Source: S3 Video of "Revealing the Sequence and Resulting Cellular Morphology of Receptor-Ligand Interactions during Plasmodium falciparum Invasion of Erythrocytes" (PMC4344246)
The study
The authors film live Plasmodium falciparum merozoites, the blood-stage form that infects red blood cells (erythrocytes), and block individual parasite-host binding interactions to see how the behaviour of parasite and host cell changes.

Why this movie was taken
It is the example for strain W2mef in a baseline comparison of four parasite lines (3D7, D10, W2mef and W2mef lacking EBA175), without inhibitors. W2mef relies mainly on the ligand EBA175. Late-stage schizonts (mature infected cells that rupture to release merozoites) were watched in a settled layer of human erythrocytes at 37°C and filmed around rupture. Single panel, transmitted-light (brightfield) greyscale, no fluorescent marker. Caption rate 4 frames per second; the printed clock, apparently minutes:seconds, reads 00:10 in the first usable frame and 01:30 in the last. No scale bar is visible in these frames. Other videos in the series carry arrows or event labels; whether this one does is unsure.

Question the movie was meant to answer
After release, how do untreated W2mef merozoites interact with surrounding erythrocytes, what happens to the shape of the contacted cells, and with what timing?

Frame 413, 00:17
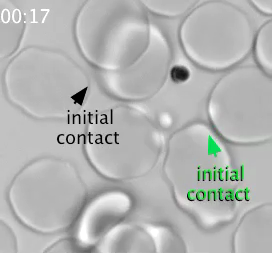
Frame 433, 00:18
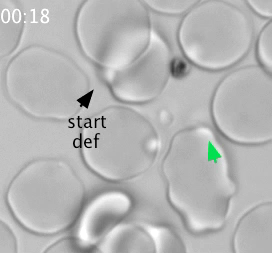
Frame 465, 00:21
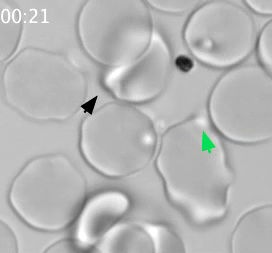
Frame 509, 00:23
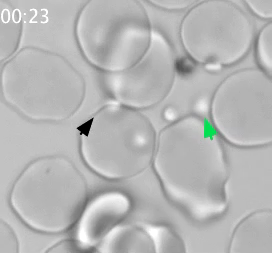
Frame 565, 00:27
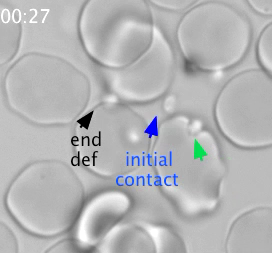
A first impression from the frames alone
Two merozoites that arrived about ten seconds apart are labelled as invading the same cell within about one second. Seen and labelled: contacts at about 00:17 and 00:27, deformation onsets at 00:26 and 00:29, ends at 00:31 and 00:34, but invasion labels at 00:41 and 00:40. The staggered start converges and the order reverses, because the first parasite waits about 10 s after deformation and the second about 6 s. Established: each parasite builds its own AMA1-RON2 junction, so independent timing is the simplest expectation. Inference: a shared host state, such as membrane tension relaxing after the second deformation or a host calcium or phosphorylation change, may have gated both entries. Coincidence in a single cell, or imprecise calling of entry onset, remains quite possible.

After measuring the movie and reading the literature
Two parasites entering one cell: shared timing doubtful
In one red cell, two malaria parasites that arrived 11 seconds apart carry "invasion" labels one second apart, but most of the catching-up came before they pushed on the cell, the moments of entry cannot be timed that finely, and none of five same-cell pairs in two companion movies lines up.

The labels say what the reader reported. In one already wavy erythrocyte, two merozoites have contact labels 10.8 s apart, deformation onsets 3.4 s, deformation ends about 2.4 s, and invasion labels 1.0 s apart in reverse order. Both end up as ring-like bodies inside the cell.

The tests that would settle the interpretation could not be run: many W2mef double invasions, a junction marker, host calcium and membrane tension. What follows weighs the label coincidence, not its cause.

Most convergence is not at entry. The first merozoite touched the cell for 9.2 s before deforming it, the second for 1.8 s. What a shared gate would have to explain is a pause of 9.6 s against 6.2 s. The paper's W2mef pre-invasion time is 12.1 s with SD 13.5 s. Drawing pauses independently from 12 labelled in S2-S4 puts labels within 1.25 s in 19% of draws, but starting from the contact gap the figure is only 4%. The second number goes against my reading; the pair was, however, chosen because it coincided.

One second is not a measurement of entry. The first merozoite is end-on and shows no visible crossing or contrast step at its label, by a measure not validated on a visible entry. The second, in profile, forms a two-lobed image across the membrane from about frame 700 and loses its outer lobe by about 757, so it may have started up to 3 s before its label at 751. Order and gap are uncertain by several seconds, which partly meets the reader's own refutation test.

In the companion movies, 0 of 5 same-cell pairs (3 cells, S1 and S4) have near-simultaneous labels. Of three pairs timed at both ends, one narrowed (22.4 to 18.0 s) and two widened (10.2 to 12.6 s with reversed order; 6.7 to about 8.2 s). These are other parasite lines, so they are comparisons, not replicates.

One residue remains. Both wavy-cell pauses exceed all ten others labelled in S2-S4 (0.9-5.0 s), which speaks against full independence. A resistant host cell delaying entry is already proposed in PMC7644091. But pauses around 10 s are ordinary in another dataset (PMC3515438), this is one cell, the test is post hoc, and an S4 cell held unequal pauses (5.0 and 2.4 s).

Fig 1 and S1 Table pool timings; nothing I read analyses entry gaps within one cell. Figs 2-6, S1 Fig and S2 Table images were not opened. Coincident labels on separately timed entries is the best explanation for this cell; a shared trigger is unsupported and untested.

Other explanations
1. A shared slow host cell, lengthening both pauses without synchronising them. About 15%. For: the two longest of 12 pauses are in this 1 cell (1 of 66 orderings for a named pair, but several same-cell pairs exist and the test was chosen afterwards). PMC7644091 says a weaker motor or more resistant red cell can delay initiation of internalisation; control median pause 3.7 s. Against: one cell; in S4's right cell, green (5.0 s) and light blue (2.4 s) shared a host with different pauses; end-on viewing may delay label calling, and if blue began entering about 3 s early its pause falls to about 3 s, inside the ordinary range.
2. A shared host event (tension, calcium, phosphorylation) releasing both together. About 5%. For: the label coincidence and the 4% contact-based chance figure. Against: 0 of 5 other pairs coincide; blue may be crossing before its label. No channel records such an event, so it is untested, not excluded.
3. Annotation convenience, both labels placed once entry was obvious. About 4% as sole cause, though likely a contributor; the two texts also vanish within 2 s of each other.

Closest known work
Nearest, PMC7644091 (passages opened): times the pause before internalisation (control median 3.7 s, longer with a myosin mutation) and says a weaker motor or more resistant red cell can delay entry. Same: pause length can depend on parasite and host. Left as new: only a single cell in which two parasites share long pauses and nearly coincident labels; the passages read do not compare parasites on one cell.
PMC3515438 (passages opened): P. yoelii and P. falciparum timing, resting phase around 10 s, P. falciparum pre-invasion 21 s (7-44). Same: pauses of 6-10 s are ordinary in another dataset. Differs: no double-invasion timing in the passages read.
PMC5333951 (passages opened): EBA175 binding to glycophorin A raises erythrocyte deformability through phosphorylation. A possible cell-wide mechanism; no paired entry timing in the passages read.
PMC4735681 (abstract only; not opened): merozoites trigger pre-invasion host kinase modification of the red cell cytoskeleton.
Four searches gave no paper on synchrony of two entries into one cell; they match titles and abstracts of open papers only.

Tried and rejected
The radial ring tracker for green locked onto the cell edge and the ring-score fit was unstable at frames 688-724; both discarded. The difference-of-Gaussians contrast track found no entry step for green but was not validated on a visible entry. S4 has the same frame count and size as S3, so I tested for a duplicate; differences of 15-37 grey levels show a different movie. The bootstrap used 3.8 s for the S4 red pause; the colour onsets in a check give 3.4 s, a change too small to matter to the conclusion. It was not rerun without the two wavy-cell pauses. Calcium movies S13 and S14 were not opened.

